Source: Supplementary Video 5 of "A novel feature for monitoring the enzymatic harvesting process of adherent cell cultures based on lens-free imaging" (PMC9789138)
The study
The authors film adherent human periosteum-derived mesenchymal stem cells with a compact lens-free microscope inside an incubator at 37 °C while an enzyme solution (TrypLE Express) is applied to release them from the well. They develop an automatic image measure of detachment, to help decide when to stop the enzyme.

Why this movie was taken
It is a visual check of the stopping time, using cells of donor 4 after 5 days of culture, with undiluted TrypLE. No stain is used. Left: reconstructed phase image, comparable to phase contrast. Middle: reconstructed intensity image of the same field, comparable to bright field; the authors score bright regions as detaching cells. Right: percentage of detached cell regions (of total cell area) against harvesting time, 0 to 20 min; the green horizontal line is the chosen 92.5% threshold. Image titles are black, and are set to turn green if the threshold is reached. Images were taken every 20 s; no scale bar.

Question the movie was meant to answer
How do the cells respond to the enzyme over time, and does the state of the culture in the images agree with the measured percentage and the threshold?

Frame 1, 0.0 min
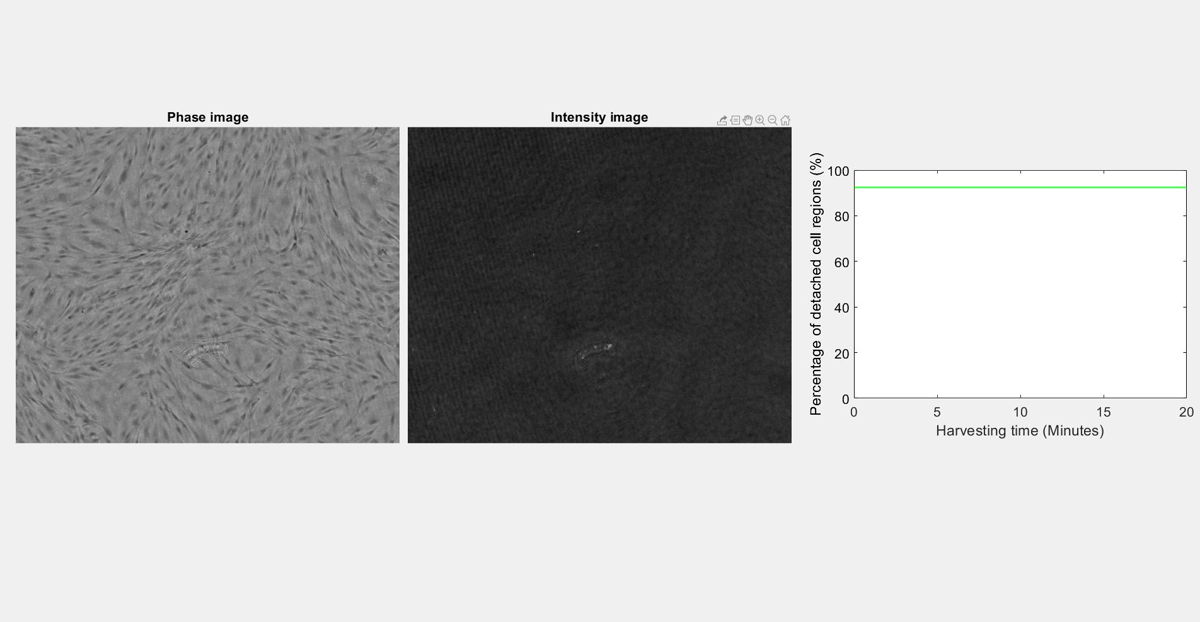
The periosteum-derived stem cells form a nearly confluent sheet after five days of growth, each still spread flat and spindle-shaped, with neighbours aligned in streams that curve into swirls, as crowded fibroblast-like cells typically do. From other work, such a shape is a balance of forces: integrins grip adsorbed and secreted matrix proteins such as fibronectin, focal adhesions tie them to actin stress fibres, and myosin pulls against these anchors, while cadherins help hold neighbours together. TrypLE, a recombinant trypsin-like protease, cuts proteins after lysine and arginine, so it should sever matrix and the outer parts of adhesion proteins. As anchors fail, the cells' own cortical tension should draw them in and round them up before they come free. The experiment asks how fast and how uniformly this happens, and when 92.5% of the cell area counts as detached.

At present the adhesions appear to hold: the phase image shows elongated cells throughout, and the intensity image is almost uniformly dark because flat, thin cells hardly focus light, whereas rounded ones should act like small lenses. The few bright specks and one short curved streak are probably debris or already loosened material. No detachment percentage is plotted yet.

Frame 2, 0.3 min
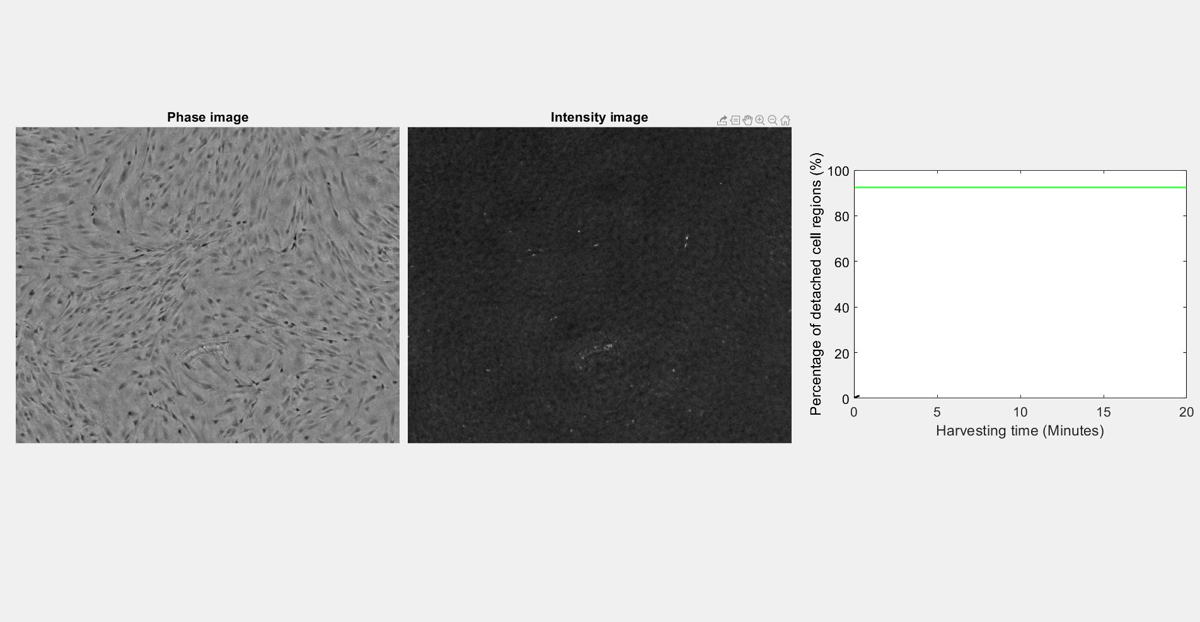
The first cells are beginning to contract within about 20 s of enzyme exposure, while the sheet as a whole still holds. In the phase image a scattered minority of cell bodies has turned much darker and more compact, and some spindles have lost a tail and bulge at one end, as expected if cytoplasm is drawn in and the cell thickens around its nucleus. The contrast of the rest of the sheet is unchanged, so this is a change in individual cells. New bright points appear in the intensity image, scattered singly or in short rows along the cell streams, so a few cells have probably thickened enough to focus light. The scatter suggests that cells differ in how many anchors they can lose before tension wins. Early retraction probably reflects the most exposed or most strained adhesions failing first, perhaps helped by the EDTA in TrypLE, which removes the calcium that cadherins need.

Neighbours remain aligned in their swirls, and the measured detachment has only just begun, near 1%. The curved streak stays in place, which favours adherent debris.

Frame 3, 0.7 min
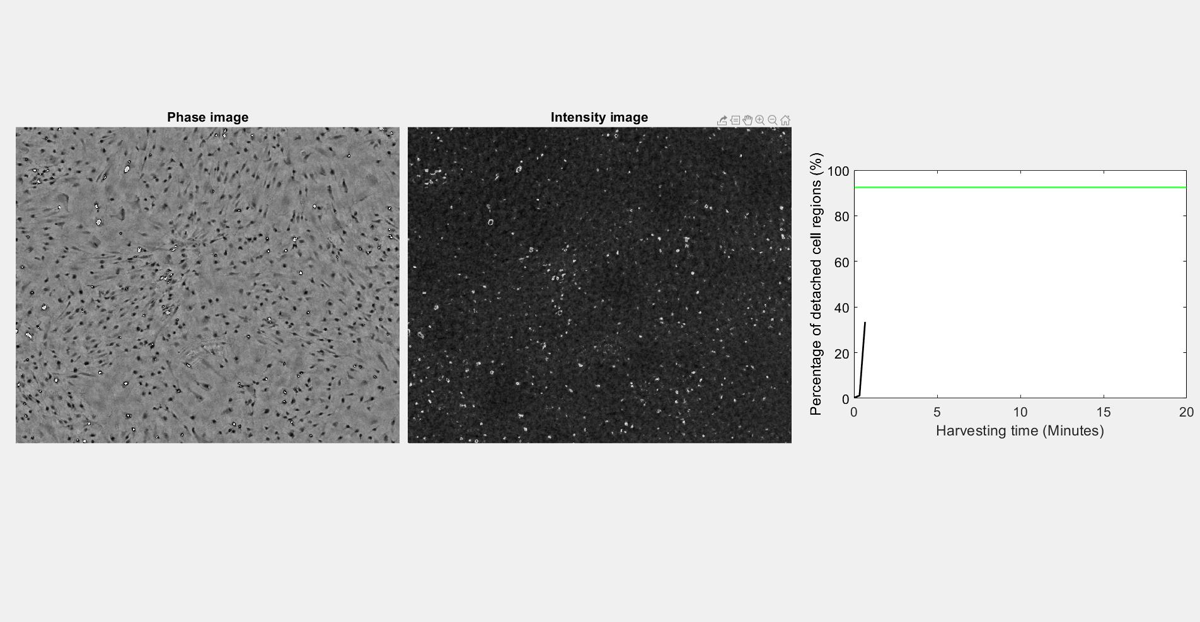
The sheet has passed abruptly from holding to recoiling: within about 20 s, cells across the whole field shorten into compact bodies, some still tapered, and the swirls lose much of their continuity as neighbours pull apart. A lag followed by sudden collapse suggests cooperative failure. As protease cuts some anchors, myosin tension probably shifts onto those remaining, which then give way quickly. In other adherent cells too, trypsin triggers retraction within tens of seconds, driven by tension already stored in actomyosin.

Many scattered cells are now thick enough to focus light in the intensity image, and the detached score jumps from about 1% to 33%, in line with the phase image. A few small clusters of ring-like, rounded cells seem furthest along. Most cells have contracted without yet becoming bright, so rounding probably lags behind retraction. The score shows rounding; it does not prove that these cells have left the surface. The culture remains well below the threshold.

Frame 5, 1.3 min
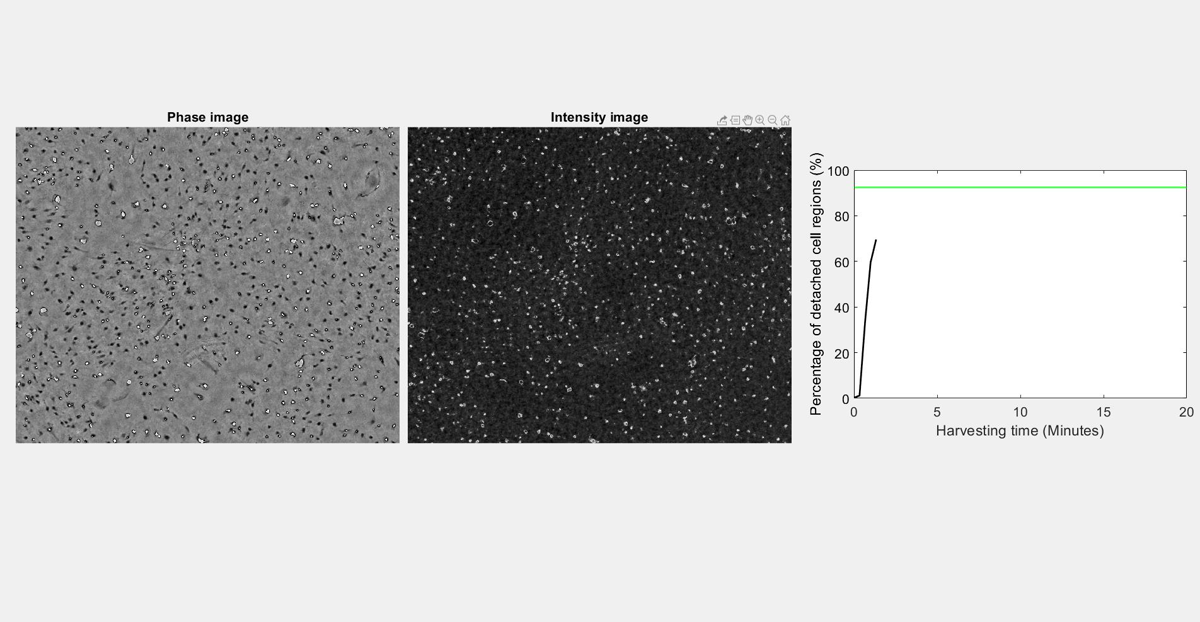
The sheet has become a field of separate, compact bodies with bare surface between them, and rounding is now following retraction. The swirls are nearly gone in the phase image, although some tapered cells still point along the old alignment, probably held by a remaining tail anchor. Many more cells focus light in the intensity image, some as small rings, and the bodies with a bright phase centre rise from about 6% at 0.7 min to about 28%: cells that had shortened but stayed dim are catching up.

Very broad, flat cells go more slowly. One in the upper right part of the field still covers the width of many neighbours, but its thin margin has folded inward around the nucleus since 0.7 min. A larger spread area means more anchors to cut and more cytoplasm to draw in.

The detached score climbs from 33% to about 60% in 20 s, then only to about 69% in the next 20 s. Most unscored bodies now look compact and dim, so the slowing may reflect the lag before a retracted cell thickens as much as better-protected adhesions in a few spread cells.

Rounded cells largely keep their places, including the central cluster, so many are probably still tethered or resting on the surface. The culture remains below threshold.

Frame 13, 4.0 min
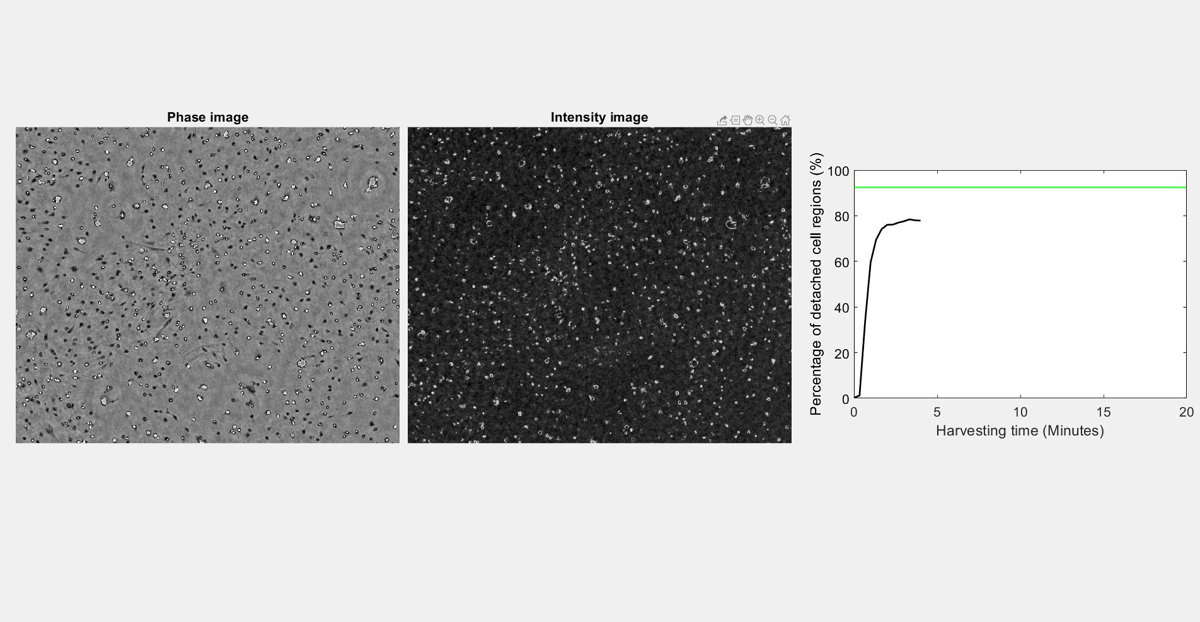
The culture has moved from rapid collapse into a true pause: most cells have already spent their stored tension, and only small further rounding follows. The detached score rises from about 69% to 76% by roughly 2 min, then creeps to about 78% and flattens, well short of 92.5%. The cells pause with it: bodies with a bright phase centre rise from about 28% at 1.3 min to 37% at 2 min, then stay near 40%. So the score is tracking a real halt in thickening.

The broad flat cell in the upper right part of the field has drawn in its margin by about 2 min and now makes the largest closed outline, still with a short tail, so at least this outline is one retracted broad cell and not a clump.

Only a few cells are still plainly stretched, notably two long thin ones beside the central group, probably holding on at their ends. Most of the unscored cells are therefore compact bodies that have not yet thickened, perhaps because residual attachments under the body keep them low. The stretched cells are a small, resistant minority.

Most bodies keep their places and relative spacing, so rounding has outpaced true release; with little flow, even freed cells could simply rest where they were.

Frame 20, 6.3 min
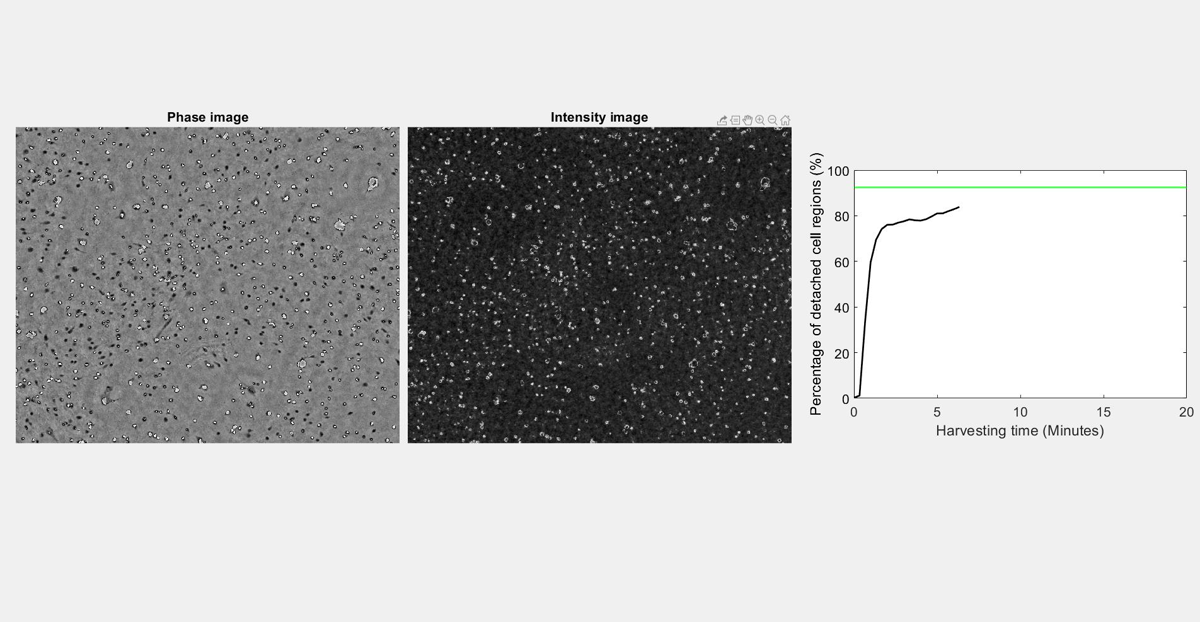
The resistant cells are now giving way slowly, so the plateau was a pause and not an endpoint. One long thin cell beside the central group shows it directly: still stretched at 4 min, it loses its far hold, gathers its body into a bright, compact end by about 5 min, and is left trailing a shortening tail at 6.3 min, while a flat neighbour next to it rounds up. A second stretched cell nearby stays spread.

The detached score climbs from 78% a little past 4 min to about 84% by 6.3 min, roughly 2 to 3 points per minute, against tens of points per minute during the first collapse. Such a pace fits continued digestion of buried or matrix-shielded anchors, with the protease's access, rather than cell tension, probably now setting the rate; once its anchor fails, the long cell still draws in within about a minute.

Most of the gain comes from already compact bodies that thicken: those with a bright phase centre rise from about 40% to 48%. The large outline in the upper right part of the field also tightens and shortens its tail as that broad cell draws in.

Almost every body keeps its place, so the movie still shows rounding more clearly than release. The culture remains below 92.5%, and the titles are still black.

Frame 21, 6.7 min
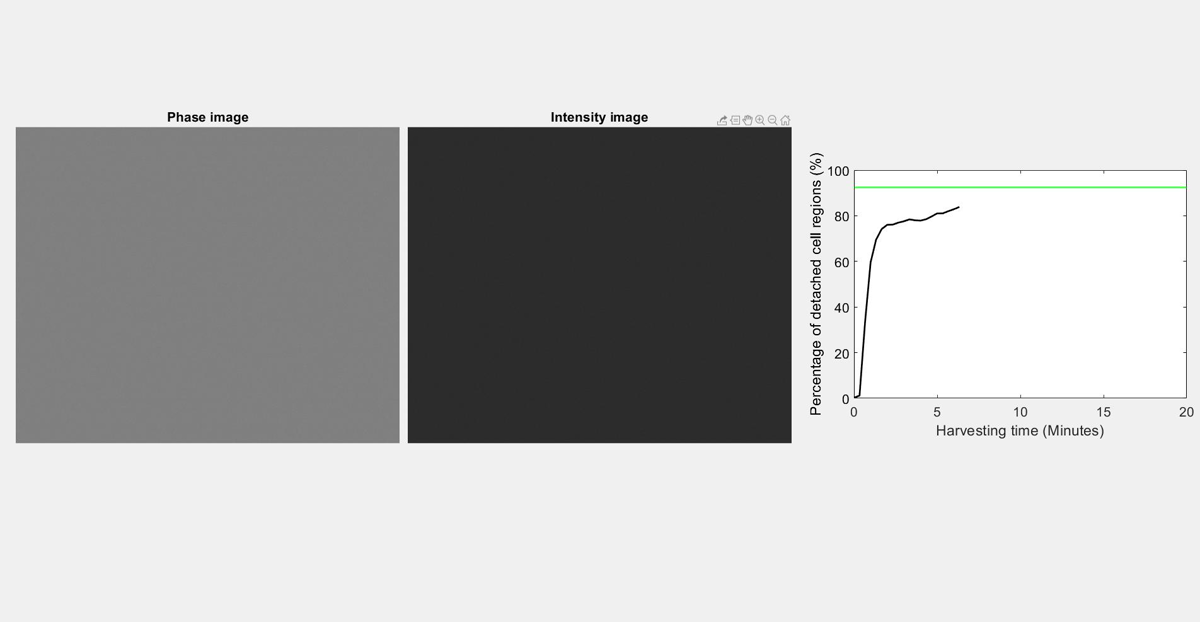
This moment gives no information about the cells, whose last known state is still that of 6.3 min: mostly rounded bodies, about 84% scored as detached, with a slowly yielding minority.

Both images have gone blank, losing the background texture as well as every cell, and the detachment curve has not advanced, so this is most likely a missing or failed reconstruction. Mass release is a poor explanation. Rounded cells coming free would probably settle or drift, and would still bend light while in the field. Even a washed well should leave some debris, residual cells or background grain, and the score should gain a new point.

The enzyme presumably keeps cutting the remaining anchors during the gap, but that cannot be seen here. The culture has not been shown to reach 92.5%, and the titles remain black, so the blank field should not be read as a completed harvest.

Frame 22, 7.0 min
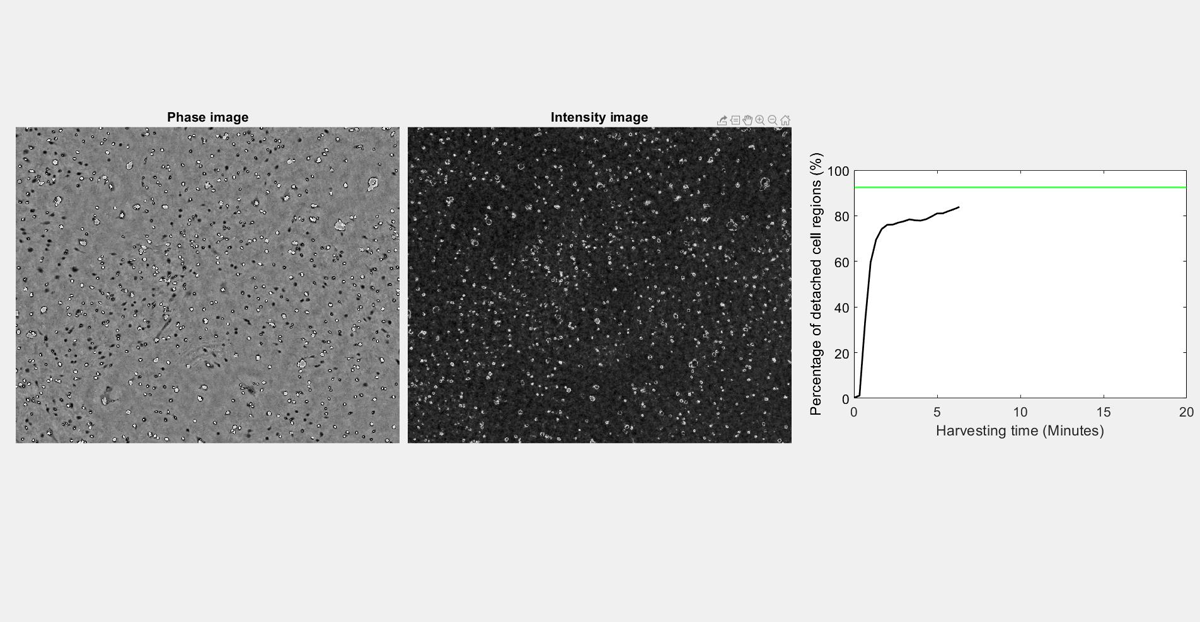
The rounded cells were there all along: they reappear across the whole field, which confirms that the blank images were a failed reconstruction and not a mass release. Cells that had truly been lost could not repopulate the surface as the same kind of dense field within 20 s.

The culture is still in its slow phase. Nearly all cells are compact dots in the phase image and bright points or small rings in the intensity image. The denser central group and the irregular outline in the upper right part of the field persist, so the cells have neither been swept away nor begun to re-spread. Such persistence fits rounded bodies that are weakly tethered or simply resting on the bottom, while the enzyme probably continues to trim residual anchors.

The detachment curve still ends near 84% at 6.3 min, so any progress across the gap is unmeasured. The black titles agree that the threshold has not been registered.

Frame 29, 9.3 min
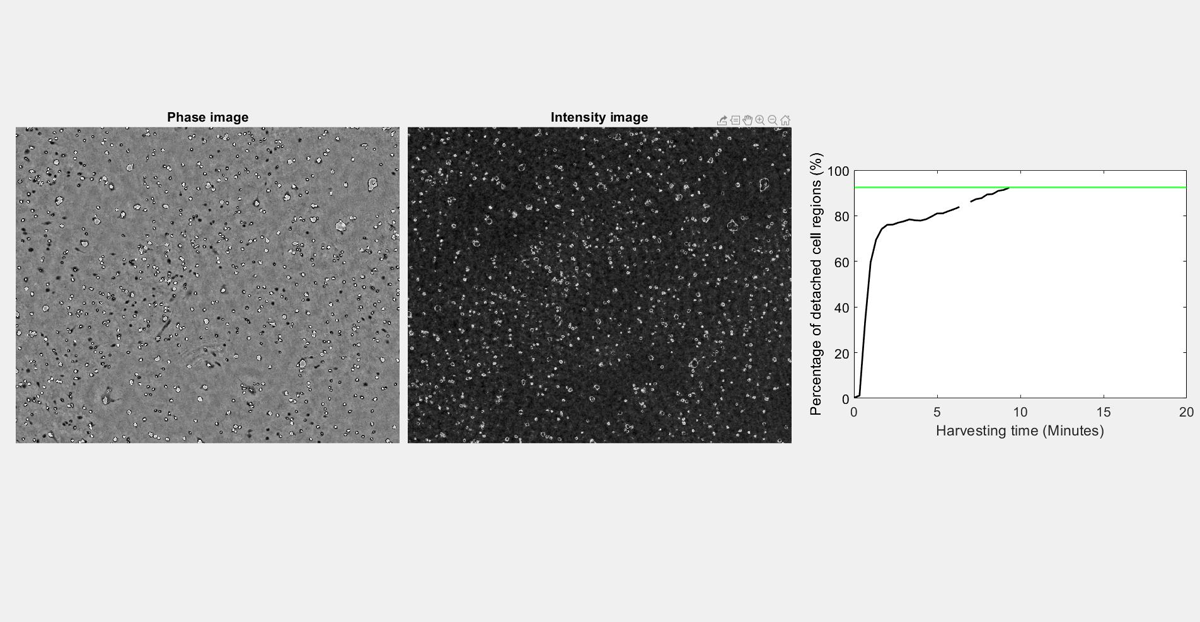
The retracted cells are thickening at a faster pace again, bringing the culture to the edge of the stopping point. The detached score resumes at about 86% at 7.0 min, in line with the earlier climb, so digestion very probably continued through the missing image. It then rises to about 92% by 9.3 min, still 2 to 3 points per minute.

The phase image shows where the gain comes from. Bodies with a bright centre rise from about 52% to 65%, and about a third of those that were dark at 7.0 min turn bright-centred where they stand. In phase imaging such a change means more optical path through the body, so these cells probably draw up taller as their last basal attachments loosen, although slight lifting could add to it. The score therefore rises mainly because many compact cells finish rounding, and only little because stretched cells let go.

The unscored fraction has roughly halved since 6.3 min while the rate has barely slowed, which fits gradual thickening of many cells better than a shrinking pool of sudden failures. The stretched cell near the central group still holds on.

Bodies shift by only a fraction of a cell width and the larger outlines stay, so release from the surface is still unproven. The score lies just under 92.5%, consistent with the black titles.

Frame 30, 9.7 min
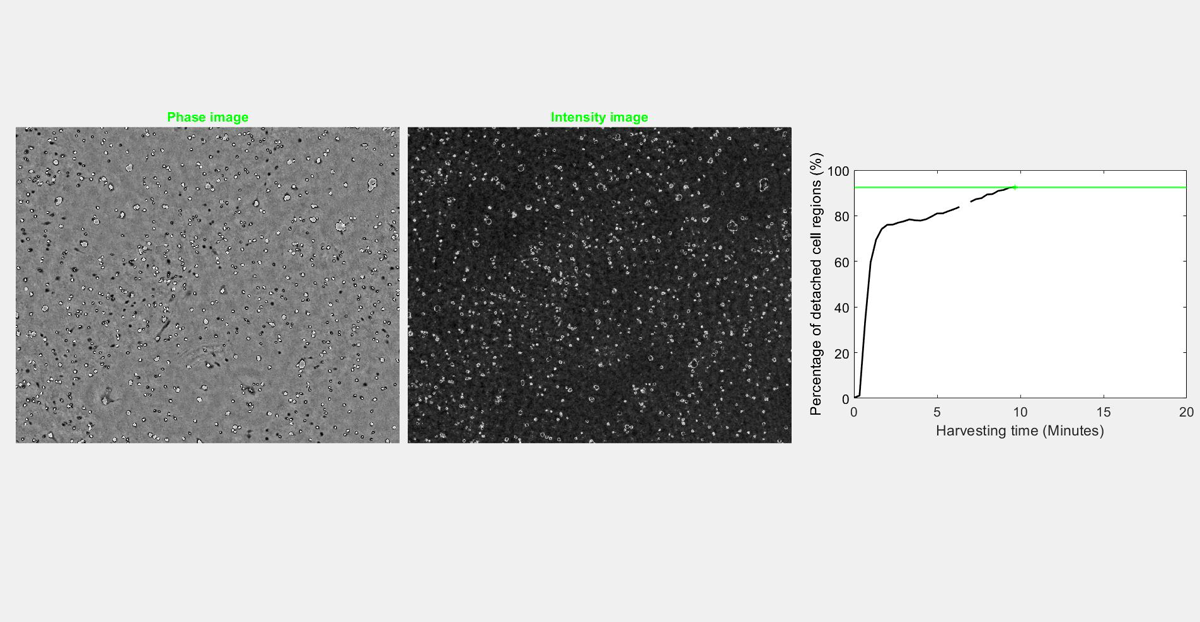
The culture crosses the 92.5% stopping point by about 9.7 min, through the same slow rounding as before and not a new event in the cells. The detached score edges up from about 92%, and the titles change to mark the threshold. Over these 20 s the compact bodies, rings and larger outlines look essentially the same, in the same places.

The images agree with the score in that nearly every cell has lost its spread shape, so most load-bearing adhesions have probably been cut. The crossing does not mark a finished state: at least one long cell near the central group is still plainly stretched, and about a third of the compact bodies still have a dark phase centre and may not have thickened fully. Nor do the images show cells leaving the surface; many may still rest there or hang on by thin tethers that gentle tapping or flow could break. Stopping here makes sense because longer protease exposure can also strip surface proteins the cells need for survival and reattachment.

